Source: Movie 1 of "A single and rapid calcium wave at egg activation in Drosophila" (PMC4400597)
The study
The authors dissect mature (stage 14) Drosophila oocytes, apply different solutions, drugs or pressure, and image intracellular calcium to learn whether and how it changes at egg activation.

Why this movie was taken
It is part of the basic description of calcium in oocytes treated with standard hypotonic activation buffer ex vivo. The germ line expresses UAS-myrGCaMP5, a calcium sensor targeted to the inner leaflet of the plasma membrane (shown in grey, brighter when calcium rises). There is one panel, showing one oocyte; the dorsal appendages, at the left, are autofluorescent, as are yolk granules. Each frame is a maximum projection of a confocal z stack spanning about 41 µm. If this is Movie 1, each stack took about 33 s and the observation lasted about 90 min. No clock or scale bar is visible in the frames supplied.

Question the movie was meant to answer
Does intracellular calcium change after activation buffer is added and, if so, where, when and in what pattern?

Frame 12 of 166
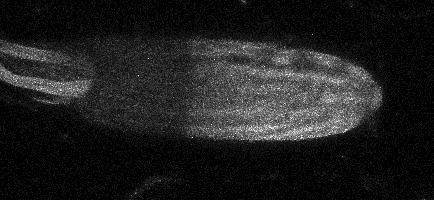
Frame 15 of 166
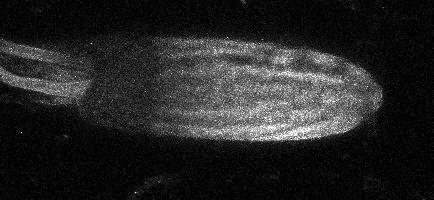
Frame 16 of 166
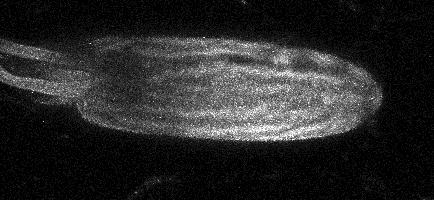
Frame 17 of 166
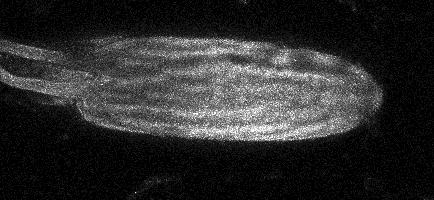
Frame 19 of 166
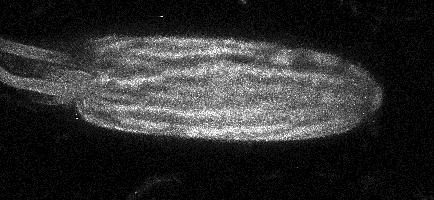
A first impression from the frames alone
The anterior cortex probably starts its own calcium rise just before the slow posterior wave would arrive. Seen: in frame 15 the posterior front is about three quarters of the way forward, and earlier inspection found a separate raised patch between the appendage bases. In frame 16 the anterior margin and flanks are raised, while an island on the facing surface stays low. That island fills in frame 17. The posterior front had been slowing, so a single front does not easily explain this jump. Inference: swelling or shell stress opens entry at the anterior late, or the posterior event primes it. A wave coming round the unseen side would look similar.

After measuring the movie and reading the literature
Fly egg's calcium wave finished from both ends
In the paper's showcase movie of a single tail-to-head calcium wave in a fly egg, the head end lights up about four minutes before the visible wave should reach it, much as the authors report for other eggs but not for this one.

When activation buffer reaches a mature Drosophila oocyte, calcium rises at the posterior pole and spreads forward. Movie 1 is the paper's type example; its frames match Fig. 2A. Does that wave finish the job alone? The decisive tests, whole-surface imaging or blocking the wave at mid-length, cannot be run here, so independence of the anterior rise is inferred.

The early anterior rise is real. The visible front advances steadily at 10.7 ± 0.4 pixels per frame and stands near x=160 at frame 15. In that frame a patch between the appendage bases rises by 19 grey levels, about 16 times its earlier scatter, while tiles over the unlit surface do not rise. The image did not shift. The visible front would need about seven more frames, or four minutes, to get there. In frame 16 the anterior and both flanks surround a low island, and signal dips between the anterior end and the posterior front. The island fills next, and that zone recovers last.

The simplest account is a second rise starting near the anterior end. Movie 2 shows this plainly: an anterior front runs back into the oncoming one. In Movie 4, with cytochalasin-D, an anterior wave starts while the visible posterior wave retracts. Movie 3 is a looser match, since its main second site is anterolateral. Counting the main movie, an anterior rise ahead of the visible front appears in 4 of 4, at the anterior end itself in 3 of 4, and as a followed backward front in 2 of 4.

One measurement cuts against a simple slow anterior front. About 60 pixels of both flanks rose within a single frame, and the island closed from the sides too. Some of the spread therefore probably ran on the hidden side. A posterior wave racing round that side remains possible at about 20%. It would need a lead of about 80 pixels, whereas visible rows differ by about 12, and the flanks are brightest anteriorly. The cause is untested: a higher anterior threshold, late buffer arrival and priming all remain open. The Methods admit inconsistent medium spread.

The paper reports secondary anterior propagation for Movies 2-4, and Fig. 1B shows a similar closing island. Later work cites waves from either or both poles. What is left is a small correction: the showcase 'posterior wave' was probably completed from the anterior as well.

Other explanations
1. The one posterior wave ran ahead on the unseen side and came round (about 20%). For: about two thirds of the circumference is hidden (estimate); the low flank leads the centre by about 10 px; the flanks fill almost together and the island closes from the sides; Movie 3 shows very uneven fronts. Against: it needs a lead of about 80 px while visible rows agree within about 12 px up to frame 15; the flank signal is highest at the anterior end; in Movie 4 the visible wave retracts. Not excluded by this movie alone.
2. Artefact (about 3%): appendage movement, glare, or slices of one stack taken at different times. Against: shift 0.2 px or less, the patch persists, and one 33 s stack cannot create a 7-frame lead. Slice timing could sharpen the flank jump.
3. Late buffer arrival at the anterior under displaced oil: compatible with the best reading as the reason for the delay, since medium spread was inconsistent; not separable from a higher anterior threshold.
4. Deep diffusion from the posterior wave: unlikely, as the cortex between stays at baseline, though depth below 41 µm is unseen.

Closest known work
Nearest: PMC4400597 (source, opened): reports secondary anterior propagation in Movies 2-4. Left as new: only that Movie 1 / Fig. 2A, described as one posterior wave, also shows an early anterior rise, with its timing.
PMC7044060 (opened, passages): waves from the anterior or both poles, citing Kaneuchi 2015; both-pole waves in modified Robb's buffer (n=4), starting together rather than staggered.
PMC7252351 (opened, passages): wave starts from the 'pole(s)'.
PMC8331238 (opened, sections): a small percentage start anteriorly; all cortex can admit calcium; swelling needed for propagation.
PMC10965083 (opened, passages): nothing on poles found.
PMC4311822 (Kaneuchi 2015): tried, not available; known only through citing papers.

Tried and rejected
Rejected: appendage movement, repeated frames, local noise. Half-rise timing did not give a clean anterior-first order, because amplitudes keep climbing (many anterior points 17-18.7 frames), so I used onset and fraction of rise. The column front tracker failed in Movie 4 at frames 2-6 and for posterior values after frame 14; there I rely on images and ROI values. Flank profiles did not show the deep trough seen in the centre, which weakens a simple anterior front. Movie 3's second site rises first at x240-280, behind the anterior margin, so it is not counted as an anterior-tip start. Searches did not return Kaneuchi 2015 or the oocyte Trpm paper.

